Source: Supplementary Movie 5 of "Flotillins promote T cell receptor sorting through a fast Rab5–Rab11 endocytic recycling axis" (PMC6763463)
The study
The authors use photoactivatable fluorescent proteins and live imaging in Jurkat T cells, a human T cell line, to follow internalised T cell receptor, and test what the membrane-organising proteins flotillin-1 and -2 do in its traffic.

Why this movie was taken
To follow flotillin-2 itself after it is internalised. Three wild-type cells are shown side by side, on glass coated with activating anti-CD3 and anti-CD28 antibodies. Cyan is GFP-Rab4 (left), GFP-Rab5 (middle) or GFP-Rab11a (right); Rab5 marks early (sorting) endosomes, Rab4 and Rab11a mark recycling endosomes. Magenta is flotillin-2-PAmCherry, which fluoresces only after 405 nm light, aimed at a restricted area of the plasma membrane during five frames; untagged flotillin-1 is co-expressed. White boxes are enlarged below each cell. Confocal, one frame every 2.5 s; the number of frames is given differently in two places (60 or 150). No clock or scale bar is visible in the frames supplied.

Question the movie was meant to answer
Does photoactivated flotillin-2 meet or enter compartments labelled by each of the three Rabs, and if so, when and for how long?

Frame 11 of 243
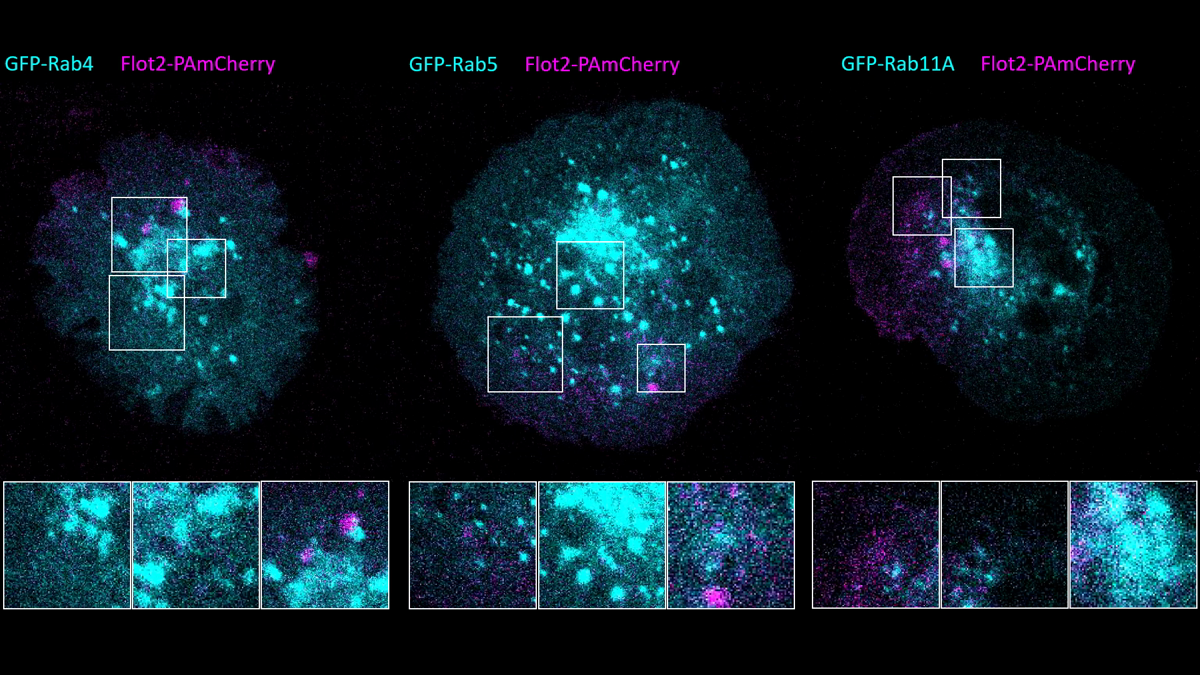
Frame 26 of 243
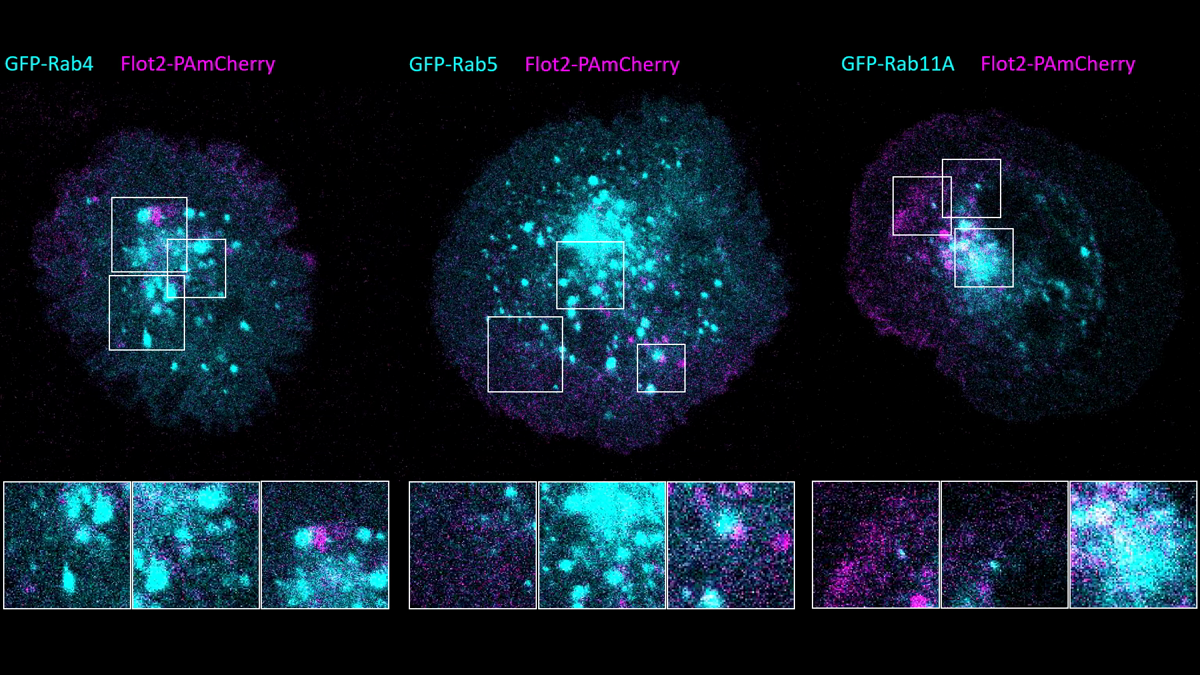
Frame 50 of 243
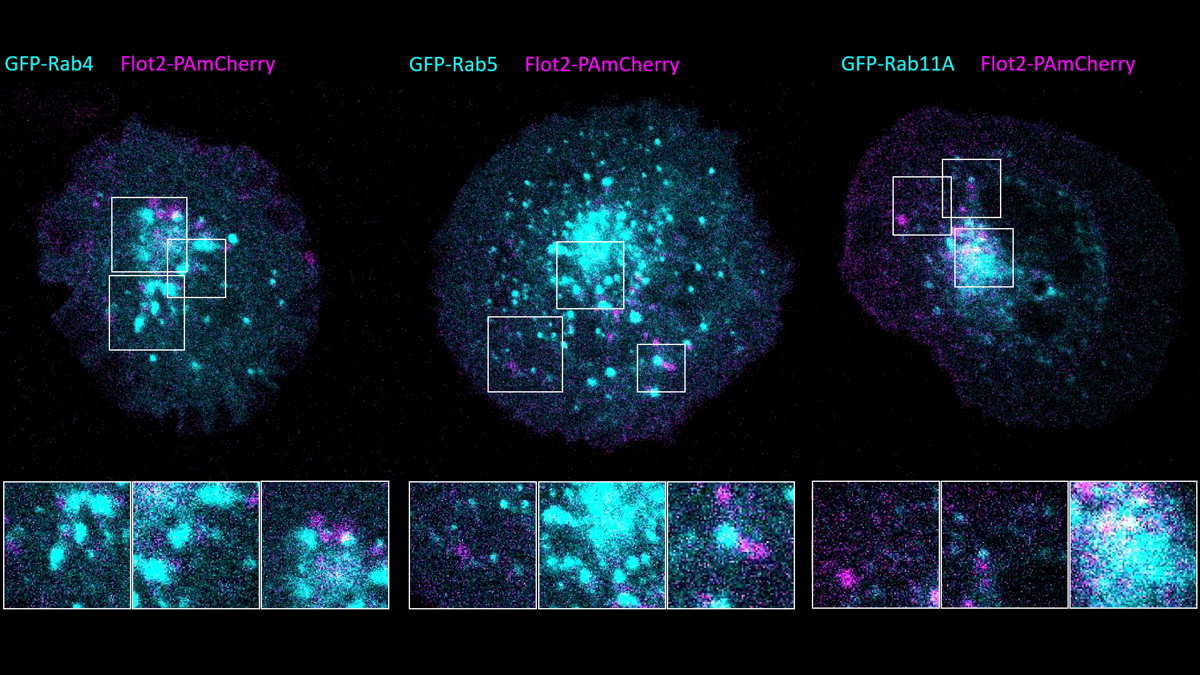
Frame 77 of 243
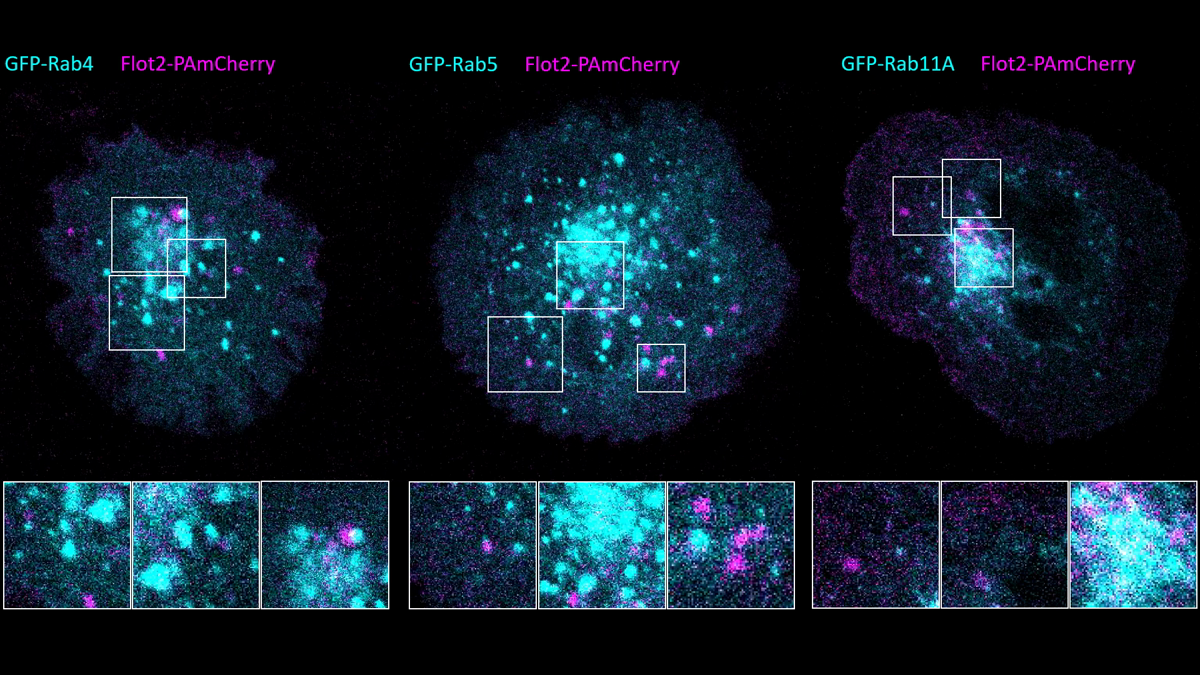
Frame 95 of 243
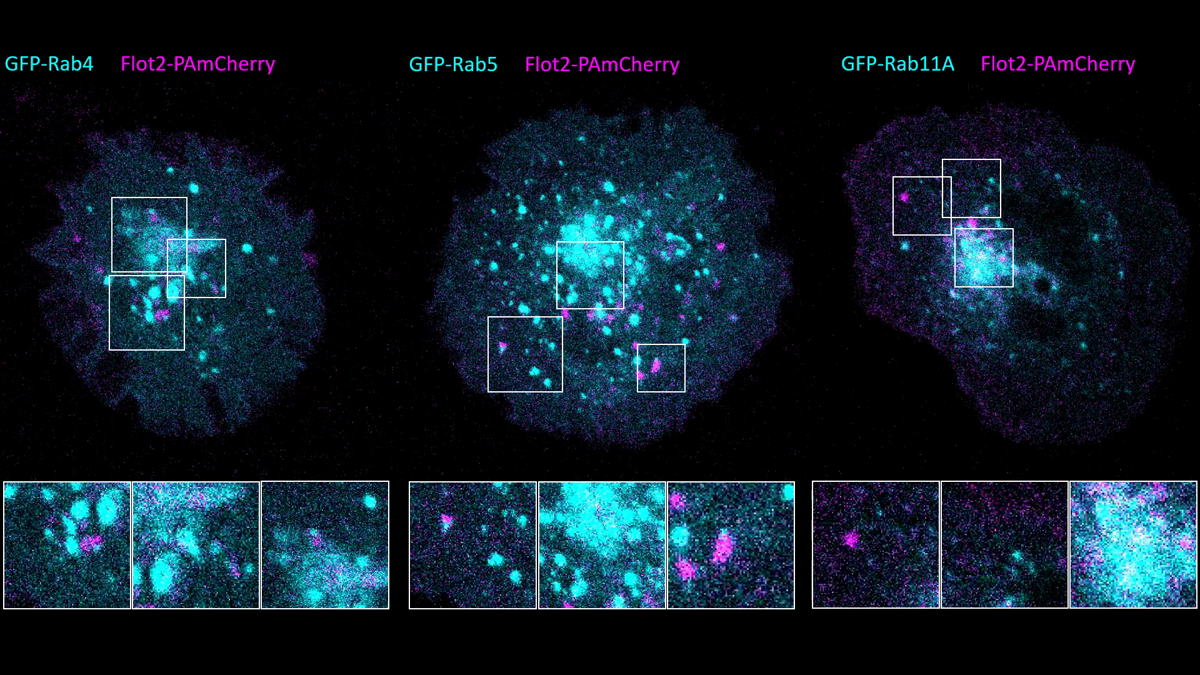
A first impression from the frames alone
Separate flotillin-2 vesicles repeatedly dock on one Rab5 endosome, at one point on opposite flanks, without visible mixing. Frames show a Rab5 endosome with flotillin-2 on one flank (26-46). It is then lined up between two flotillin-2 bodies (about 68) and is later touched again by a small one (85-91). The endosome stays Rab5-bright and the flotillin-2 bodies stay nearly Rab5-free. Established knowledge: homotypic early endosomes that fuse normally mix their membrane proteins, unless domains hold them apart. Inference: flotillin-2 vesicles may be a distinct carrier population that visits sorting endosomes by kiss-and-run, or flotillin-2 may sit in tethered domains, rather than being ordinary cargo that matures through Rab5. Chance proximity is less likely given the return visits, but cannot be excluded with one endosome.

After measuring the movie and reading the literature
One flotillin spot briefly overlaps one early endosome
In the single T cell shown, one newly internalised flotillin-2 spot overlaps one early (Rab5) endosome for about 25-30 seconds and then lies apart from it, as the paper's own figure partly shows, while later touches by other spots are not clearly more frequent than crowding would give.

Flotillins organise membrane domains, and the movie asks how newly internalised flotillin-2 meets early endosomes, marked by Rab5. The first reader saw several flotillin bodies dock in turn on one Rab5 endosome without mixing. This is 1 endosome in 1 cell, with no depth information and no membrane or cargo label, so fusion, docking and tethering cannot be told apart.

Each image is repeated about three times, so the window is about 58 s. One encounter is clear to the eye. At frames 17-23 the flotillin peak is 2-3 pixels from the Rab5 centre, coincident within resolution. From 26 to 44 it sits on the edge, and by frame 53 a flotillin body lies apart while Rab5 stays bright. So 'without visible mixing' fails at the start. At frame 50 the leaving body joins another spot, which makes its identity afterwards uncertain. The turning direction argues against a colour offset, and other Rab5 spots carry little red.

The chance tests are mostly unfavourable. Long overlaps of this kind occur in 8 of 107 flotillin tracks, with 5.1 expected after shifting the Rab5 tracks (p=0.17). After body 1 leaves, the endosome is touched in 10 of 15 images, in 2 visits. Copies of its path placed nearby give 3.5 images and 1.2 visits, and 37% of placements reach 2 visits. Return visits across the cell are not clearly above chance (12 against 7.1, p=0.09). The two bodies on opposite sides at frames 68-74 are 0.7-1 um from the endosome centre by my estimate.

Some measurements favour real contact: mean contacts last longer than chance, close pairs move together, and close spots are in small excess (12.8% against 8.2%). But 8-image contacts also exceed chance in the Rab4 cell, so this is not Rab5-specific. In the Rab11a cell, long overlaps are above chance (7 of 82, p=0.03). The coincidence test works on a visible case, TCR zeta with Rab5 (16.0% against 4.5%).

The paper already has the first encounter. Fig. 4b follows what appears to be this endosome to 25 s, the text says 'short and transient interactions', and Fig. 6 draws flotillin patches on Rab5 membrane and a flotillin-positive endosome leaving towards Rab11a. Kiss-and-run at sorting endosomes is tested genetically in PMC9359993.

My reading, at about 0.65, is one brief published association followed by incidental neighbours. Repeated docking is not supported. Domain separation remains possible but untested, and is close to the authors' own model.

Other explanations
1. Pure chance overlap in projection, body 1 included: about 0.15. For: 8 of 107 long overlaps, 5.1 expected, p=0.17; about 90-105 Rab5 spots per image; no depth. Against: small excess of close spots (12.8% against 8.2%), longer mean contacts, co-movement under 4 px.

2. A flotillin domain enters or sits within the Rab5 endosome and separates, as in the authors' model: about 0.12 as an account that this movie could establish. For: overlap, then edge, then exit with Rab5 left behind; Fig. 6 draws it. Against: 1 event, at the resolution limit, identity uncertain after f50.

3. Repeated docking or kiss-and-run at one endosome by a distinct carrier (the first reader's reading): about 0.06. For: 10 of 15 images touched, longer mean contacts. Against: visits 2, reached by 37% of placements; returns p=0.09 and 0.58; 8-image contacts exceed chance in the Rab4 cell too (3, expected 0.42, p=0.01), so not Rab5-specific.

4. Colour offset or bleed-through: about 0.02. Against: direction turns; other Rab5 spots carry little red.

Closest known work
Nearest: PMC6763463 (opened, source). Same endosome and first contact, called short and transient, with a model of flotillin domains on Rab5 endosomes (Fig. 6). Left as new: only the later touches and the chance test, and that test is mostly negative.

PMC5913236 (opened, passages): same group; flotillin-2-PAmCherry vesicles form a long-lived mobile network in Jurkat cells, coincidence within 320 nm compared with random positions. No flotillin-Rab5 contacts in the passages read.

PMC9359993 (opened, passages): kiss-and-run of Rab5 vesicles on SNX1 sorting endosomes (18 s example), needing FERARI, in C. elegans. No flotillin in the passages read; tested genetically.

PMC7311376 (opened, passages): review; some flotillin vesicles co-localise with EEA1 and Rab5, the images being of fixed cells.

Planchon et al. 2018: cited by the authors as similar; not found by search, not opened.

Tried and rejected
Body 1 as an unusual event by duration: not supported, 8 of 107 against 5.1 (p=0.17). Return visits as evidence against chance: not supported. Fixed colour offset: rejected. Bleed-through as main cause: rejected. Frame repetition: real, threefold, corrected. First contact script gave no output, rerun as a check. Method check on a visible case: TCR zeta within 2 px of Rab5 16.0% against 4.5% shifted in WT, 10.6% against 2.7% in FlotKO, 1 cell each; this checks the spot-coincidence test, not the track-duration test. Not possible: depth, membrane or cargo label, further flotillin-Rab5 cells.

